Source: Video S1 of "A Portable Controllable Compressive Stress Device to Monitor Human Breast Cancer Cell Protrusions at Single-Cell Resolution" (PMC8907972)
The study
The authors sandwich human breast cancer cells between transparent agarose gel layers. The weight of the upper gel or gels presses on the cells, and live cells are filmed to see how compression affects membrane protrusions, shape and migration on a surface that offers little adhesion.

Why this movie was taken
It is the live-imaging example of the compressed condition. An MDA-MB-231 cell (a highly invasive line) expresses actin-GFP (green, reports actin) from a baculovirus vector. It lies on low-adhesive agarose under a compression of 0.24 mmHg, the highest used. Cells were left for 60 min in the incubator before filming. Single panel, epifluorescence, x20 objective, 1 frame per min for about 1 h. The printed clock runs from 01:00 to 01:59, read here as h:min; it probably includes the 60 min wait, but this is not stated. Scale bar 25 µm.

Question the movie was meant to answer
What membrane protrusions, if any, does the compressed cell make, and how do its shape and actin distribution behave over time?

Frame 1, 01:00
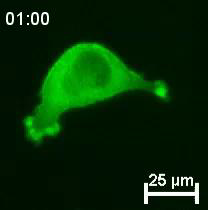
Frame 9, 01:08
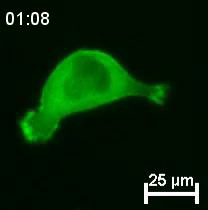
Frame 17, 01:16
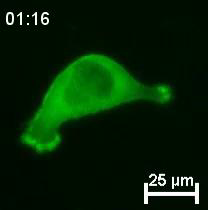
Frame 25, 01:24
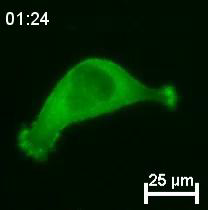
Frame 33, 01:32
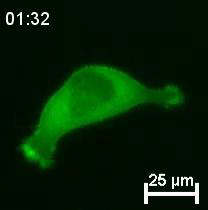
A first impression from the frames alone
The cell moves broadside for an hour behind a concave edge with no visible actin-rich front. The body moves steadily across its long axis, about 16-18 µm by nucleus or convex edge. The concave side leads, and it shows no obvious ruffle, lamellipodial rim or bleb. Strong actin accumulation is confined to the two lateral heads, which point mostly along the axis. Keratocytes also move broadside, but classically behind a convex, actin-rich lamellipodium. Here the lateral heads may step sideways and carry the body, or the confined cortex may flow and generate friction against the gels. The notes describe the displacement but do not explain how a side without visible protrusion can lead.

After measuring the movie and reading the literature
Two forward-bent arms may carry squeezed cell sideways
One breast cancer cell squeezed between soft gels moved sideways for an hour behind a smooth edge without an actin-rich rim, possibly carried by two actin-rich arms angled forward; when one arm later collapsed, this cell turned toward the other.

One compressed cell (1 of 1 available) travels across its long axis for an hour. Its nucleus moves 15.4 µm and centroid 16.6 µm along the normal to the head-to-head line, with under 2 µm axial shift; the concave edge advances 15-17 µm at 6 of 6 positions and never steps back. That edge has the poorest actin rim, 0.77-0.79 of interior, against 0.82-1.19 at the heads. The convex rear is also bright (0.89-1.05), so rim actin is not confined to the heads as the first reader wrote.

The cause is untested: no forces, sections or inhibitor on this cell. The geometry nevertheless offers an ordinary reading. The cell is a crescent with horns forward: both heads lie 20-32 degrees ahead of the axis seen from the nucleus, throughout, and both advance laterally by 13-16 µm. Opposed axial pulls would largely cancel while the forward components add, so a side without a visible rim can lead between two fronts. Against this, averaged head speed does not follow nuclear speed window by window, which leaves room for friction-driven cortical flow.

Video 4 is a wider, longer recording of the same cell. A speck stays within about 1 µm and the top-left neighbour moves the opposite way, which speaks against drift as the main cause; two faint objects do shift the same way by a third to a half as much. The paper also argues for autonomous motion. After the hour the right arm collapses and body motion changes from lateral 0.26, axial 0.00 µm/min to axial 0.92 toward the surviving head, lateral 0.10. This single event fits vector-sum steering. But the turn began at 60-73 min, before gross collapse, arm reeling-in adds to it, and the alternative outline-centroid fit, spoiled by late jumps, gave the opposite sign.

No independent repeat exists: Videos 2 and 3 show rounded uncompressed cells. A faint ventral lamella cannot be excluded at x20.

The paper plots this cell's track and speed in Supplementary Fig 3, including the sideways leg and the turn, and in passages read comments on autonomy and speed. Supplementary Figs 2 and 5, relevant to repeats and thin lamellae, were not viewed. Broadside crescent cells and tip-pulling protrusions are already discussed elsewhere. What remains is a single new case of a known kind, between low-adhesion gels. Needed: beads in both gels, confocal sections, local inhibition of one head, and a count of compressed cells.

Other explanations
(1) Gel or stage drift as the main cause: 0.07. Against: left speck moves <1 px (about 1 µm) in 91 min while the cell centroid moves about 14 px in the first hour; top-left neighbour moves the other way (-3.8 px in y, 2 to 55 min); heads separate and the cell later turns. For: two other faint objects shift the same way by +4.7 and +6.5 px (the latter is noisy and threshold-sensitive), and the speck could be dirt in the optics. (2) Convex side pulled onto a fixed chord: 0.08 as sole cause. For: centroid-to-chord distance shrinks 12.8 to 10.6 µm. Against: the heads and concave edge advance about as far as the body. (3) Cortical flow with friction against the gels, heads partly passengers: 0.17. For: steady concave edge despite unequal head rates, bright convex cortex, turn beginning before arm collapse. Against: later motion is toward the surviving head. Flow is not resolvable. (4) Thin lamella under the concave edge not seen by actin-GFP: 0.13. No apron found, slight early excess outside the front edge; x20 epifluorescence cannot exclude it.

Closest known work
Nearest opened: the source PMC8907972, same cell, track and speed plotted and drift argued against; what is left is only the description of the motion as broadside behind a rim-poor concave edge and the turn around the loss of one arm. PMC2645504 (passages opened): model and background on crescent keratocytes and amiB-null Dictyostelium, and on parts of a cell crawling apart; differs because here the side between two fronts has no visible rim and the cell does not split. PMC7407199 (passages opened): Nckap1-null fibroblasts with one pseudopod whose anchored tip is proposed to pull the body; similar idea, single arm. Not opened, abstracts only: PMC3237434, PMC12527913, PMC3914813. From memory, unchecked: bipedal keratocytes; fibroblasts turning by branching lamellipodia. Ten keyword searches found no matching report, but they returned mostly off-topic papers, so absence is weak evidence.

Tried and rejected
Opening the mask to isolate heads failed in early frames; replaced by fixed-axis end windows. Convex-edge kymographs at offsets -20 and -10 px gave -0.2 and -7.6 µm because they cross the left arm; excluded. Central faint neighbour in Video 4 is a weak fiducial; the 5-grey-level lower speck was not used. The outline-centroid track at 73-91 min disagrees with the body mask and was set aside for its jumps. Opened-mask lateral rates in the main movie (0.40, 0.29, 0.13, 0.22) are less steady than the edge because the opening includes variable arm lengths. Video 2 last frame equals its first, so it was dropped from net displacement.

